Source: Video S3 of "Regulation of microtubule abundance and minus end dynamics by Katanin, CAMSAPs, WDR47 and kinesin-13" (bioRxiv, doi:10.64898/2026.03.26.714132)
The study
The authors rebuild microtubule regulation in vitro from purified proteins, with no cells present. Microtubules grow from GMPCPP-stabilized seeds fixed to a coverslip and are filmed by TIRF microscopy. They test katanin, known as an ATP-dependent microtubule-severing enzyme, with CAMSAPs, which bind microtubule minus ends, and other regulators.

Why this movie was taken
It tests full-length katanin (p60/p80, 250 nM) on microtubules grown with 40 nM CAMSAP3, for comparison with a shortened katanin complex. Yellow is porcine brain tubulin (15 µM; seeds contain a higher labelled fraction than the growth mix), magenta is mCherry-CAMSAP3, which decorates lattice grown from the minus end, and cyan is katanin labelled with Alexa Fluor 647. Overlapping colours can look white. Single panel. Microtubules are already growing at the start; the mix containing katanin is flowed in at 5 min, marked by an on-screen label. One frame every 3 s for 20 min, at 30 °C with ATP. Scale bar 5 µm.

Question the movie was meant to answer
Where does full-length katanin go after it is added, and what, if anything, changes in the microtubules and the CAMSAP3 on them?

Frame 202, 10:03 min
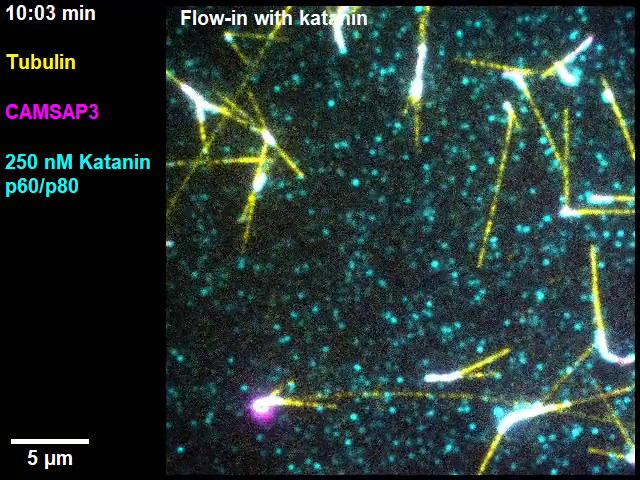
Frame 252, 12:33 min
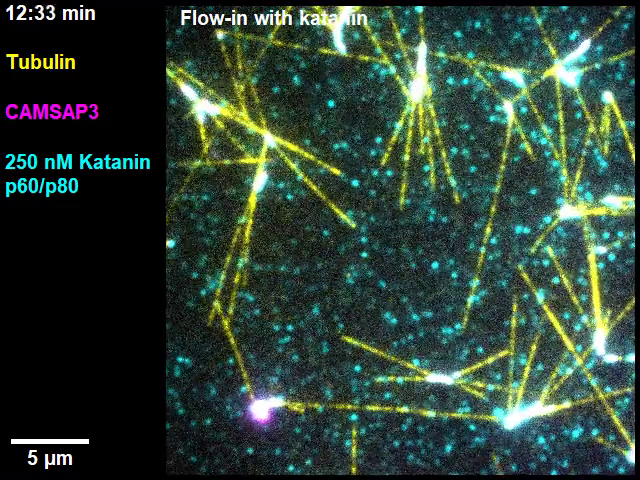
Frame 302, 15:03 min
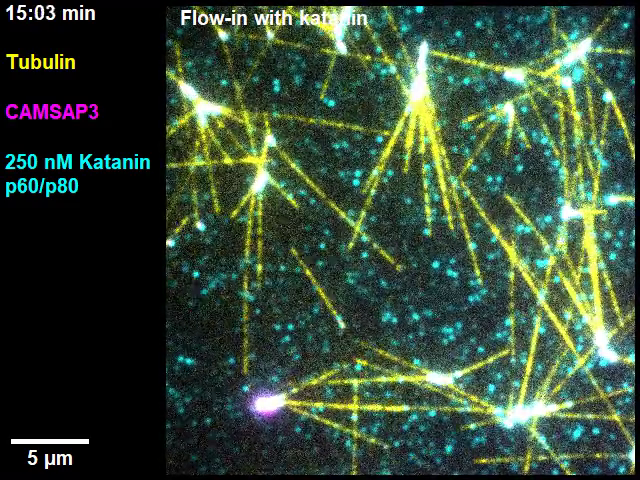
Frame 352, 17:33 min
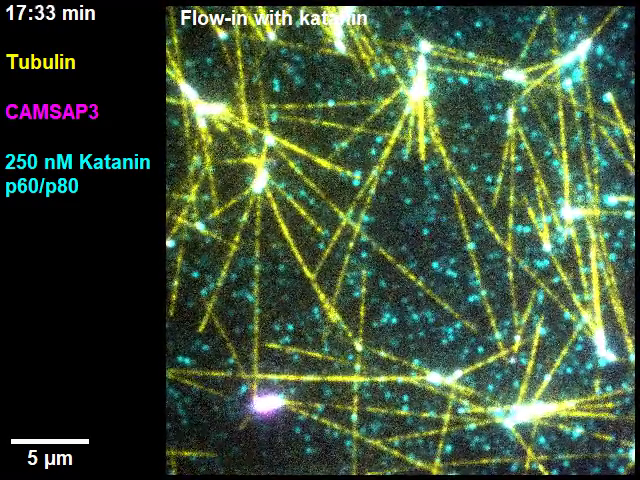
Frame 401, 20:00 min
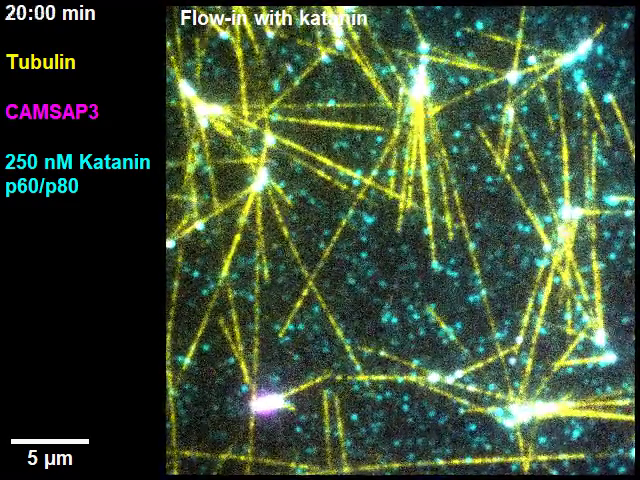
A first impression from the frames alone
A CAMSAP3–katanin site appears to become katanin-dominant, as if CAMSAP3 and lattice left while katanin stayed. This site shows strong triple overlap through about 13:06. From about 13:42–15:03 a bright patch beside it is mainly katanin signal, and a katanin-dominant spot is still there at 17:33–18:51 while nearby foci keep overlap. This is a possible exception to my note that katanin does not visibly strip CAMSAP3. Inference: repeated cutting may consume the lattice and release CAMSAP3, leaving katanin oligomers stuck to the glass or to each other. Sideways movement of the CAMSAP3 piece off a katanin deposit, CAMSAP3 bleaching, or display saturation are alternatives.

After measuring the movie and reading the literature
Katanin stuck on glass after microtubule moves away
One bright katanin-only patch is real, but it is best read as katanin stuck to the coverslip beside a CAMSAP3-coated microtubule from soon after katanin was added, and laid bare when the cut piece covering it swung away, not as CAMSAP3 being stripped in place.

The first reader saw a spot in the upper right where katanin seems to outlast CAMSAP3 and the microtubule. The spot is real, but it is one patch in one movie. Unmixing the merged colours at a fixed point gives tubulin near zero and CAMSAP3 at most 13-30 above background late in the movie, while katanin is at the display ceiling. The paper's separate grey panels for this field confirm it.

The timing changes its meaning. The curved stretch was cut near frame 145, leaving a stub that can pivot. At frame 192 tubulin and CAMSAP3 drop together in one frame and katanin is exposed. By frame 220 both return; at frame 290 they drop together for good. Both sharp losses, 2 of 2, are therefore joint. A focus carrying CAMSAP3, tubulin and katanin then sits about 0.7 micrometres away, with CAMSAP3 fading only slowly for three minutes. The decorated piece moved off a stationary katanin spot. Field drift is below one pixel and bulk CAMSAP3 does not bleach appreciably.

I then tested whether the deposit was there first. A compact katanin spot without matching CAMSAP3 stays at one position in all 7 time bins from frame 110 to 144, and nears the display ceiling by about frame 131, before the cut. It lies 3-4 pixels from the later patch. The stub hides it from about frame 150, so identity across that gap is inferred. Full-length katanin makes such specks without any CAMSAP and with CAMSAP1 or CAMSAP2, without severing, and the authors state that it adsorbs to the coverslip. This largely meets the first reader's own refutation test.

Some results pull the other way. A random point would lie this near an early speck only 4.5% of the time. Katanin excess also appears along the stretch's lower edge before the cut, and the patch is the largest katanin-only object in the field. Decorated lattice may thus gather katanin onto nearby glass. As a general effect this is weak: vacated paths show more bright katanin late (9.0% against 2.6%), but not consistently at two earlier times, and on ten small spots. Neither of the 2 other movies opened gives a clear repeat; one cannot test it.

Conclusion: observation confirmed, with an earlier start. "Katanin stayed while CAMSAP3-bearing lattice left" holds as movement over glass-bound katanin at this site. "Cutting consumed the lattice and released CAMSAP3" is not supported there. Whether the microtubule loaded the deposit is untested without raw channels and photobleaching. Interest is low.

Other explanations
1. Katanin recruited by the decorated stretch feeds the glass deposit (about 12% as the main cause; could contribute). For: excess katanin along the stretch's lower edge before the cut; largest patch in the field; visible area 86 px at f192-196, 162-170 px at f291-356; late vacated CAMSAP3 paths have 9.0% bright-katanin pixels against 2.6% in shifted masks, 0 of 500 shifts as high. Against: no consistent excess at f200-206 or f300-306 (8 distance bins: vacated lower than control in 6, higher only in the two farthest); only ten late spots; early area is hidden by the stretch; not seen in S2 severing panels.

2. CAMSAP3 removed in place by repeated cutting (under 3% at this patch). Against: 2 of 2 sharp losses are joint with tubulin, one reverses, and the CAMSAP3 focus is visible next door. For: that focus then loses CAMSAP3 and tubulin slowly.

3. mCherry bleaching (under 2%). Summed bright CAMSAP3 is 670k at f120 and 626k at f394; a large fan holds about 16-19k. Both are display-limited.

4. Display saturation alone (under 2%). The separate grey panels of Fig. 3D show katanin bright where CAMSAP3 is near background.

5. Drift (under 1%). Below 1 px.

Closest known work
Nearest: source preprint 10.64898/2026.03.26.714132 (passages and figures opened). Same field; adsorption of full-length katanin stated. Left as new: only that one adsorbed patch is uncovered by a moving stub, a detail of the assay.

PMC6618852 (passages opened): GFP-katanin on stabilised microtubules; mobile and exchanging on control lattice. Same: TIRF of labelled katanin. Differs: no CAMSAP3, and no deposit left after lattice leaves in the passages read.

PMC3521757 (passages opened): katanin dwell of about 4 s on microtubules with ATP. Differs: dwell on the microtubule, not glass; a minutes-long patch fits immobilised katanin better, though one patch can also hold exchanging molecules.

PMC10940162 (not opened, abstract): CAMSAP reconstitution without katanin in the abstract. No report of katanin footprints appeared in five searches, which cover open PMC titles and abstracts only.

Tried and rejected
- Drift: rejected.
- Bleaching: rejected as cause.
- General katanin footprints on vacated paths: first test 12.4% against 2.2% at the end but confounded by halos. Distance-matched, vacated exceeds control in 2 of 8 bins at f200 and f300, 2 of 4 at f350 and 4 of 4 at f394. Shift test 9.0% against 2.6%. Late excess is real in these pixels but rests on ten small spots, several near the lower image edge.
- Other candidate sites: 6 inspected; 2 clear glass specks from f125, 2 at minus ends with glass specks alongside, 1 a glass speck beside the cut stretch near (602,362), 1 off the CAMSAP3 path early (541,262).
- Deposit growth from 15 px (f110) to 166 px: not used as a factor, since the stretch hides it early. A check shows near-ceiling brightness before the cut.
- Channel-offset check: early excess is local to x576-580 at f110-125 (79-125, against 63 or less in neighbouring columns), so not a general edge offset; the later general edge excess may be.
- Three reference coordinates in a check missed a bright focus and were ignored.

